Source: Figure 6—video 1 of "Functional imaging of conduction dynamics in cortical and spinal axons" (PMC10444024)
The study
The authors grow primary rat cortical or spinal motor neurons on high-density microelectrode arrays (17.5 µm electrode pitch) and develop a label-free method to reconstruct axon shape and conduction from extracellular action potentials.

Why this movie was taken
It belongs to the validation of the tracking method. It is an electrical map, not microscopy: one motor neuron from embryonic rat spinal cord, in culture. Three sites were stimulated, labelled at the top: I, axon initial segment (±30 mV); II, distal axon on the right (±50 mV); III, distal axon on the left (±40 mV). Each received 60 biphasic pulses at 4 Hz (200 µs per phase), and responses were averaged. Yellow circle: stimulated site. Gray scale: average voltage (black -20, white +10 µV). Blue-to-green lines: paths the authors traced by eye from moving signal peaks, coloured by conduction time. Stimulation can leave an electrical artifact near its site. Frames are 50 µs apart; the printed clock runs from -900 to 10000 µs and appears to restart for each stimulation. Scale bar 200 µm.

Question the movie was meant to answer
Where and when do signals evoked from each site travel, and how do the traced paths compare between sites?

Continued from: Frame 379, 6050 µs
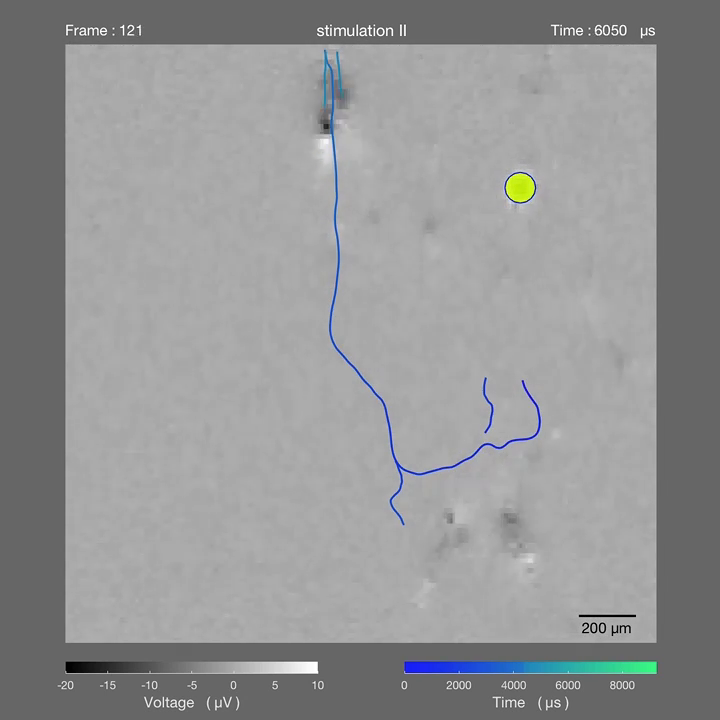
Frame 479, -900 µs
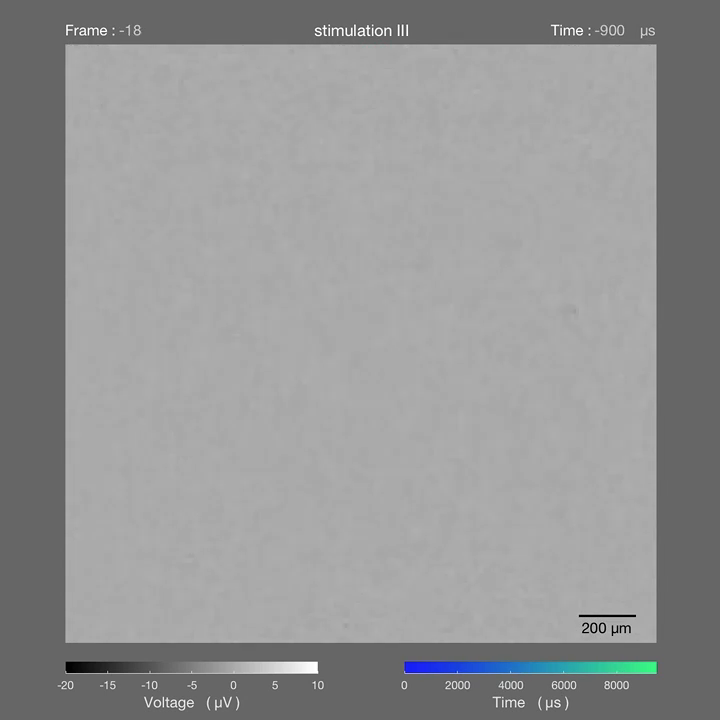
The spike evoked at the right distal axon, having passed the initial-segment region, now runs outward through the sister branches, dividing again and again. The left sister comes down at about 0.4 m/s, becomes strong and compact near 6950 µs, then splits, one daughter heading obliquely outward. That daughter forks near 8350 µs, slows to roughly 0.3 m/s across the fork, and recovers to about 0.5 m/s. By about 9250 µs it runs through the spot where site III lies and then leaves the map. The right sister's front hooks around below and climbs again, with a saturated negative spot near 9400 µs where two traced paths then diverge. As in stimulation I, large local signals coincide with branch points, where extra membrane has to be charged. These paths overlap those of stimulation I, so this is ordinary outward conduction, without any reflected spike.

Unlike stimulation I, fronts are still moving at 10000 µs, because the spike first had to travel back to the proximal junction. The recording ends before conduction does.

The clock has now restarted for stimulation III, the left distal axon. At -900 µs the average map is quiet, so the late spikes have died out well within the 250 ms between pulses.

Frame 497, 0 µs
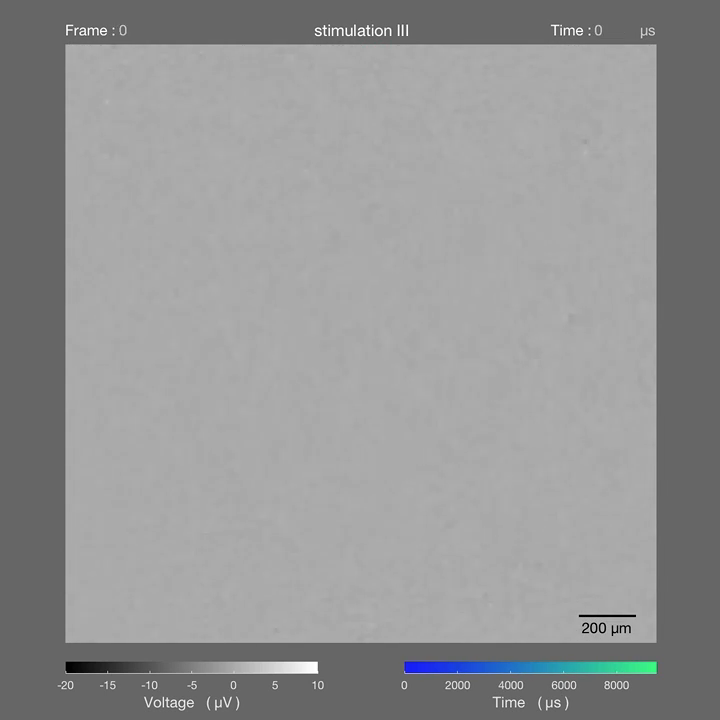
The neuron again stays silent on average up to the clock's zero: no negative peak travels between neighbouring electrodes, and no artifact is visible yet. The axon is probably at rest with its sodium channels recovered, so organised signals leaving the left distal site after zero can be credited to this pulse, once its artifact is set aside.

One small spot toward the right is slightly negative at -900 and -800 µs, positive from -600 to -300 µs, and nearly gone by zero, without travelling. The same spot, within about one electrode, flickered before stimulations I and II, with the same negative-then-positive order as before I. Late in both earlier recordings it was no noisier than its surroundings, which argues against a permanently bad electrode. A stray spontaneous spike, perhaps from another cell, is plausible: a single spike of about 100 µV would average to roughly 2 µV over 60 trials. Its return in all three short baselines could also reflect a small disturbance before each pulse. Either way, it says nothing about conduction.

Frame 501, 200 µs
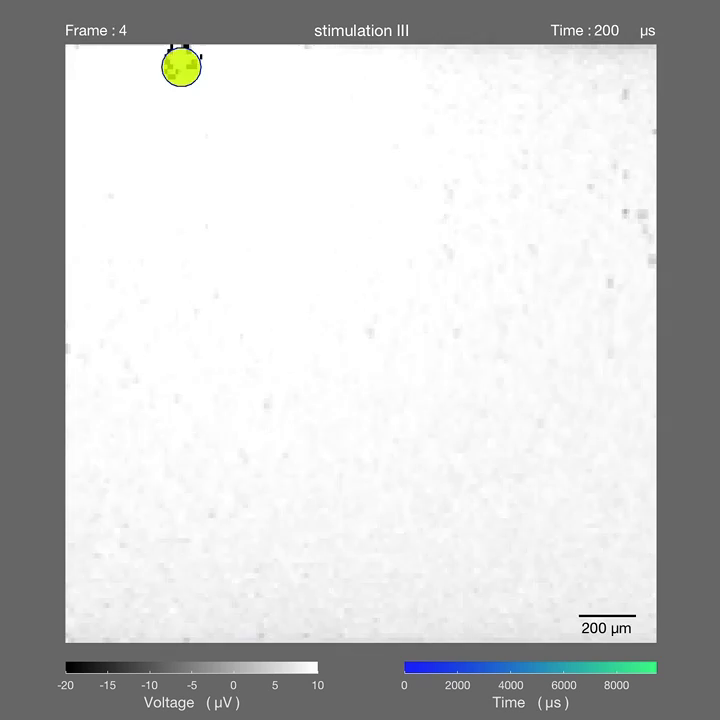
The pulse has probably begun to depolarise the left distal axon, but no spike can be seen yet. Within 100 µs positive voltage covers the whole array, saturating within roughly 350 µm of the site, and by 200 µs nearly the entire field is close to the top of the scale. No axon could do this: at the 0.4–0.7 m/s measured earlier, a spike would cover only about 40–140 µm in 100–200 µs, whereas this signal is already more than 2 mm away. It is stimulation artifact, as in I and II. Any sodium current starting at the site is hidden beneath it, including among the saturated negative electrodes there. Scattered spots farther out form no moving path.

The site lies only about 80 µm from the array edge. If the axon fires both ways, a spike heading toward that edge could leave the map unseen, so conduction may be traceable in only one direction.

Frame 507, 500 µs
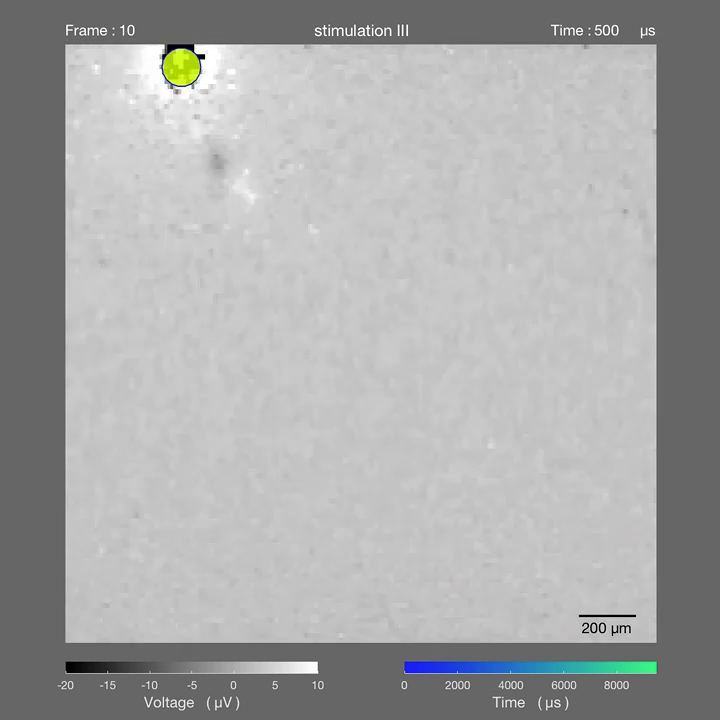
The left distal axon has fired, and a spike is conducting inward from the site. As the field-wide artifact clears, a negative patch of sodium entry appears about 255 µm out at 300 µs, then moves to about 320 and 360 µm by 400 and 500 µs. The positive patch ahead moves from about 400 to 445 to 490 µm, where outward current is probably charging resting axon. Both advance near 0.5 m/s along one oblique line, within the earlier range, and residual artifact would not travel this way.

At that speed, the spike could not have covered 255 µm since the artifact appeared. The pulse probably brought a stretch of axon to threshold well beyond the electrode, or the first stretch conducted faster.

Only one process is visibly active, unlike the several in stimulation II, and no path is traced yet. The bright halo around the site at 500 µs resembles those in I and II, so it is probably artifact. Whether this spike is heading toward the initial segment is still unshown.

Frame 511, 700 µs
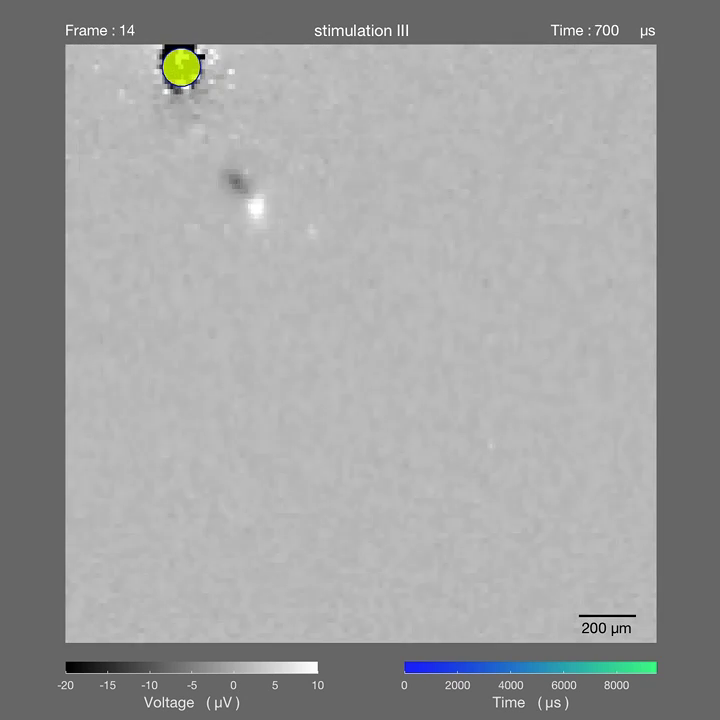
The spike from the left distal axon keeps conducting inward along the same oblique line, but it seems to slow over the last 100 µs. The leading positive patch moves from about 480 to 540 to 565 µm from the site at 500, 600 and 700 µs, and the negative patch behind it from about 360 to 430 to 450 µm. Both average 0.4–0.45 m/s. The final steps span only one or two electrodes, so the slowing is tentative.

As it slows, the positive patch becomes compact and saturated, and the negative one deepens. Active membrane behind is probably charging a concentrated area ahead, perhaps a branch point or swelling, as I suggested for stimulations I and II. An axon passing closer to the electrodes could also strengthen the signal, and no split shows.

The halo around the site has almost gone, consistent with artifact. No second process fires, no path is traced yet, and arrival at the initial segment remains unshown.

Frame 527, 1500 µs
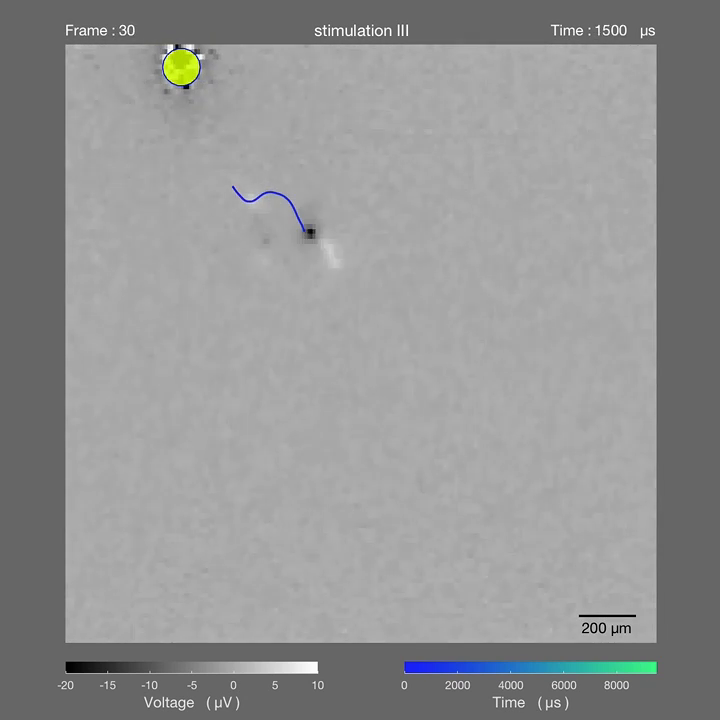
The spike from the left distal axon stalls and splits into two, which supports the branch point I suggested at 700 µs. The concentrated positive area turns strongly negative by 800 µs as its sodium channels open. It then creeps only about 30–60 µm by 1000 µs, probably while charging two processes. By 1100 µs there are two negative patches. One follows the traced path at about 0.5 m/s. The other, weak and untraced, runs off to one side at about 0.25–0.35 m/s and fades, as a thinner branch might. Stimulations I and II traced a fork with a short side branch at this same place, but with spikes arriving from the opposite direction. A branch point therefore explains this stall better than a chance change in electrode contact.

About 740 µm out, the traced axon has a distinctive spot. It is faintly positive from 700 µs, strongly positive at 1200 µs, and a compact negative at 1400–1500 µs without moving. Current from the approaching spike probably charges it before it fires. Extra membrane, dense sodium channels or closer electrode contact could explain its strength. A new elongated positive patch ahead suggests that conduction continues. Arrival at the initial segment remains unshown.

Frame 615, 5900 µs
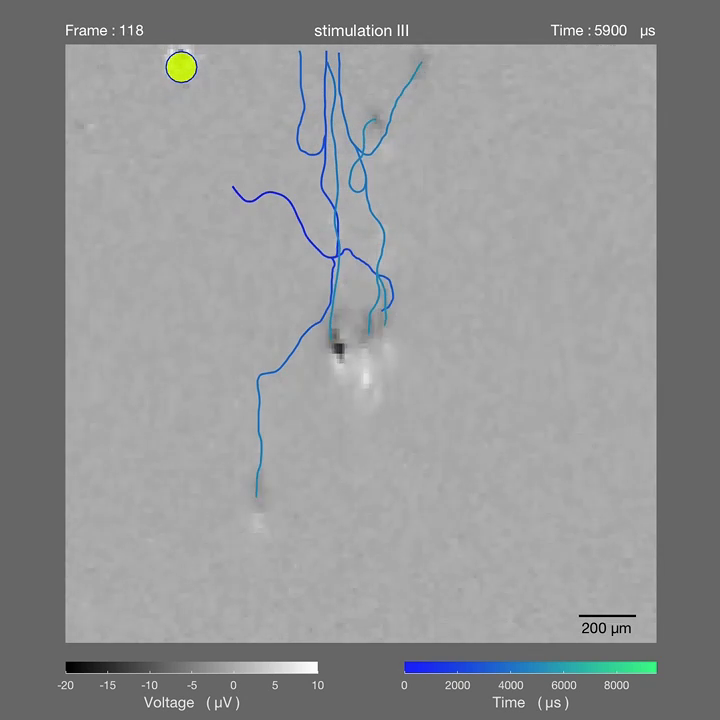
The spike from the left distal axon reaches a junction about 860 µm out near 2200 µs and fires all three other processes there, as a backward-travelling spike should. The strong negative signal at the junction, with positive voltage ahead, again fits extra membrane being charged. One arm, probably the thickest, conducts at about 0.6 m/s, gives off a hooked side branch and leaves the map near 3600 µs. It is the left sister branch of stimulations I and II, now conducting toward the soma, and it passes close to where site I lies. The other two arms run at only 0.2–0.3 m/s, probably because they are thinner; the shorter one stops by 4400 µs.

Fronts then come back in at the same edge, a first near 3900–4000 µs and a stronger one near 4500 µs. They descend the other two proximal branches, the right sister and the main axon. The wait from left sister to main axon, about 1 ms, matches the reverse wait in stimulation II. A junction shared by all three branches, just beyond the map and probably near the soma, explains both. The main axon's front passes beside the arm junction without re-firing it, as a separate axon would. By 5900 µs it is strongly negative at the main axon's first branch point.

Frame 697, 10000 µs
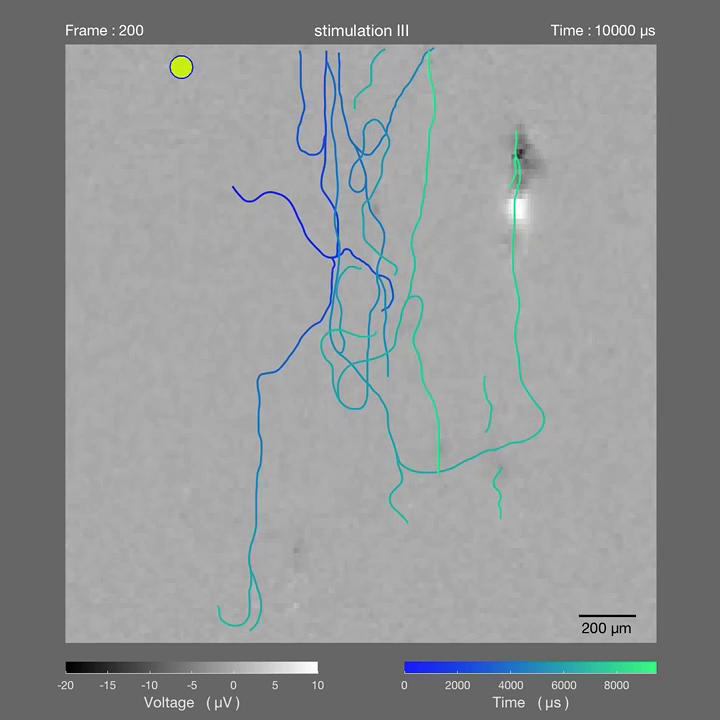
The spike evoked at the left distal axon now repeats stimulation I's outward run along the main axon, about 5 ms later. It is strong at the first branch point near 6100 µs, strong again near 6700 µs on the oblique stretch, then at the second branch point near 7800 µs. From there it turns up the right axon and reaches site II's position near 9400 µs and the tuft by 9900 µs. The first-to-second branch step takes 1.7 ms, close to the 1.8 ms in stimulation I and the 1.6 ms backward in stimulation II. The strong places are the same whichever way the spike arrives, so they probably reflect fixed local structure, whether branch points, dense channels or close electrode contact.

The right sister's front splits before 8000 µs: one daughter leaves the map at about 0.45 m/s, while the other slows from 0.3 to 0.2 m/s, probably being thinner. The slow arm from the junction forks near the opposite edge and stops.

At 10000 µs the tuft is strongly negative, with a positive patch back along its parent axon. Stimulation I showed the same pattern before paths descended from the tuft, so a recurrent branch is probably being charged, though repolarising current is possible. Conduction outlasts the recording. Almost no signal falls outside the traced arbor, so this pulse, unlike I and II, seems to have fired only this neuron.

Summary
A spike advances because sodium entering the active membrane makes the outside negative, while outward current charges resting membrane ahead. All three baselines were quiet apart from one faint fixed spot, and early field-wide artifact hid each spike's onset. From the initial segment (I), the main spike ran at 0.5–0.7 m/s, stalled near 1100–1300 µs at a probable branch point, and reached the right-hand tuft near 5000 µs. Two sister branches fired from about 900 µs. The right distal axon (II) fired and conducted backward along I's main axon, passed site I's position near 4800 µs, and about 800 µs after leaving the map re-entered through both sisters. The left distal axon (III) conducted inward, stalled near 800–1000 µs, reached a three-way junction near 2200 µs, ran up the left sister past site I, and then drove the right sister and the main axon outward.

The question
Yes, for the traced paths. About 90% of the paths traced in II and III lie within 20 µm of those in I, against under half when the maps are mirrored. Each distal spike reverses along the route by which I reached its site, then runs outward elsewhere: II through site III's position near 9250 µs, III through site II's position near 9400 µs. Travel times agree too: first to second branch point takes 1.8 ms in I, 1.7 ms in III and 1.6 ms backward in II. The same neuron's spontaneous spikes follow these paths from one soma region, which supports a single arbor. Off-map gaps and artifact hide the proximal junction itself.

Much else was recruited. Strong untraced fronts in I and II have almost no counterpart in spontaneous spikes, so they are probably other neurons' axons. Known work finds that raising stimulation voltage tends to co-activate neighbours (PMC4980679). III shows almost none.

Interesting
1. One axon branch excites another through a proximal junction. Crossing between main axon and left sister takes about 1 ms both ways (II and III), and the sisters' lateness in I fits the same detour. Extra path, junction loading or slow invasion near the soma could cause it. Fairly confident; locally blocking sodium channels near the soma should abolish the far response.

2. Signals are strong and compact at the same places whichever way the spike arrives (both main-axon branch points and the left fork), with stalls at some. Branch loading, dense sodium channels or close electrode contact could explain them. Loading need not mean failure: cultured cortical axons showed no branch failure in over 8 million recorded spikes (PMC6504789). Moderately confident; image branches and channels, then stimulate at 20–100 Hz.

3. One lower branch is traced in I but not III, yet faint signals lie on it at 9100–10000 µs, about 4.3–4.5 ms later than in I and several times weaker. Since III does arrive there, timing jitter may blur its average, or some trials may fail. Tentative; single-trial detection would separate these.

